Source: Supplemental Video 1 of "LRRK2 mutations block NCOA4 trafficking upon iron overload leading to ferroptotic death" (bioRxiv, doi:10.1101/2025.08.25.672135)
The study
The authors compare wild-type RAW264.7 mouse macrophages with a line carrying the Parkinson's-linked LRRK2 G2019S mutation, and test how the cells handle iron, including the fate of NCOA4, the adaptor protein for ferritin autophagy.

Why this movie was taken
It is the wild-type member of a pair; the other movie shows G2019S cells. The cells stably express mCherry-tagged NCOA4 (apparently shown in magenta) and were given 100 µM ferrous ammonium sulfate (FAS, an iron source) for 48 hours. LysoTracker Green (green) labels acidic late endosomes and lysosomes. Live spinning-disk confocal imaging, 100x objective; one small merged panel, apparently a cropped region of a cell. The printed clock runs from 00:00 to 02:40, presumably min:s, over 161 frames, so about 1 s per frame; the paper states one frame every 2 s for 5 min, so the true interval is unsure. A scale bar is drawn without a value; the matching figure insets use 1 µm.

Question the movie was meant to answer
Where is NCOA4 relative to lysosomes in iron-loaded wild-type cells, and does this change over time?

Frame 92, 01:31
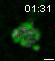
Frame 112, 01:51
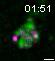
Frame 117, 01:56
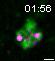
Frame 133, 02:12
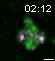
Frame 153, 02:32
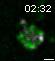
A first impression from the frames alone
NCOA4 puncta sit deep within the acidic outline for about 8 s, then one comes back to the margin. Seen: at 01:58 and 02:03 both puncta are compact, bright and almost surrounded by LysoTracker. They are closer together than earlier in the movie. By 02:08 one is back at the outer edge while its partner hardly moves, and by 02:12 it regains a faint acidic rim. Known: endosomes in HeLa cells take up NCOA4 condensates by microautophagy. Inference: this could be a reversible membrane pocket, an engulfment attempt that fails before scission, or a condensate wedged between packed lysosomes that open and close around it. A stalled, reversible engulfment would be a step at which LRRK2 could act. Stacking in depth remains possible.

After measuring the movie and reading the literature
An NCOA4 droplet enters a lysosome's outline, then returns
Once, in one iron-loaded macrophage, a bright NCOA4 droplet moved into the outline of a large acidic compartment for nine frames and then slid back to its edge, but this single-plane movie cannot show whether a membrane ever wrapped around it.

The tests that would settle this, a depth series, a membrane marker and EM, do not exist for this movie. What follows is one event: one of two bright puncta, in one cell region, in one wild-type movie.

That event is real in the pixels. The left NCOA4 punctum moved inward from x = 14.7 to 23.3 px between frames 114 and 125 and was back at 17.0 by frame 130, while the left edge of the acidic mask stayed mostly at 14-16 px. A 4.5 px circle around it was 94-100% LysoTracker-positive in nine of nine frames (118-126), about half before, and 56% at frame 130. The step survives every threshold I tried. The right punctum stayed near its own margin, so 'both deep' is too strong. An apparent second excursion at frames 133-141 depends on threshold and is not counted. Frames are not duplicated, and simulated compression does not make a green ring around a spot lying off the disc.

What it means is open. The strongest evidence against a special enclosure is a fixed-point control: the inner position is 94-100% ringed in all 13 frames sampled, punctum present or not. The ring therefore says where the punctum is in projection, not that anything closed around it. Centre green was 121 when ringed, about 90 outside, with 114-130 in the punctum-free interior; this lies between simulated overlay and simulated cavity and depends on unknown bleed-through. A test for a slot trailing the moving punctum was inconclusive. In favour of a position in the same plane, the punctum did not dim on going in (184 against 169), although over the whole movie, where identity is uncertain, deeper positions were dimmer (r = -0.34). A dark slot beside it, open to the exterior at frame 121, makes a cleft or open dent my preferred account (about 42%), with stacking close behind (38%). A reversible membrane pocket is possible, at about 10%.

The G2019S movie has one fully ringed detection in 288 against 18 in 229, but it lacks a comparable compartment, so LRRK2 is untested.

The paper reports entry and calls it microautophagy, with four stills in Figure 2D. It does not mention return in the passages read. Ohshima and colleagues showed NCOA4 condensates inside enlarged endosomes with EM, and reversible condensate engulfment is shown in giant vesicles. I did not find a reversal of NCOA4-lysosome overlap in print. The useful part is a caution: being ringed by LysoTracker in one plane can reverse, so it is not by itself proof of uptake.

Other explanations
1. Stacking: the punctum passes over or under the compartment or a lobe. About 38%. For: one plane; ringing follows from position alone; no resolved hole (centre green 121 +/- 26 ringed, about 90 outside, interior 114-130). Against: no dimming on entry; plain addition of the signals predicts a brighter centre than seen (about 150-220 in simulations), but this rests on an assumed bleed-through.
2. Reversible membrane pocket or engulfment stalled before scission. About 10%. For: complete ring, kept brightness, physical precedent in vesicles. Against: no neck or rim formation is resolvable; the ring needs no pocket; the second excursion depends on threshold.
3. Already inside the lumen and bouncing. About 7%. For: puncta trapped in enlarged endosomes moved quickly. Against: half its circle is dark at frames 107-115 and 129-130.
4. Codec, noise or drift. About 3%: nine consecutive frames, robust to threshold, static edge.

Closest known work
Nearest in cells, opened (passages): PMC9452830 (Ohshima 2022). NCOA4-ferritin condensates incorporated into RAB5 Q79L-enlarged HeLa endosomes, 4 s imaging, CLEM; trapped puncta moved quickly. Same: condensate and route. Differs: EM support; no in-and-out event in the passages read.
Nearest for reversibility, opened (passages): PMC11187966. Light drives partial or complete engulfment of protein condensates by giant vesicles, and blue light reverses it. Same: reversible engulfment. Differs: in vitro, imposed by light, labelled membrane.
PMC13490738 (published source, opened): entry only.
Not opened (search results): PMC10203268, PMC9899248, PMC9354246 (condensate wetting and engulfment in vitro or in silico); PMC11525194 (FREE1 condensates in endosome membrane scission, plants).
Left as new: one descriptive fact, that overlap between an NCOA4 punctum and LysoTracker reversed once.

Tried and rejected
Centre-green test for a true hole: simulations need a known bleed-through; values fall between overlay and cavity, not used to decide. Channel-lag test: mean percentile 0.48 +/- 0.07 at lag -1, 0.63 +/- 0.05 at lag +1, 13 steps, 5 in the window; inconclusive. Ring coverage as evidence of enclosure: rejected, since the empty inner position is ringed too. Second excursion at 133-141: dropped, threshold-dependent. Frame interval from Figure 2D: inconsistent by eye. Loss of the left punctum at 148-151 as completed uptake: earlier fades and reappearances (frames 26, 35-39) make defocus equally possible. LRRK2 comparison: rejected, no matching compartment in the G2019S movie.

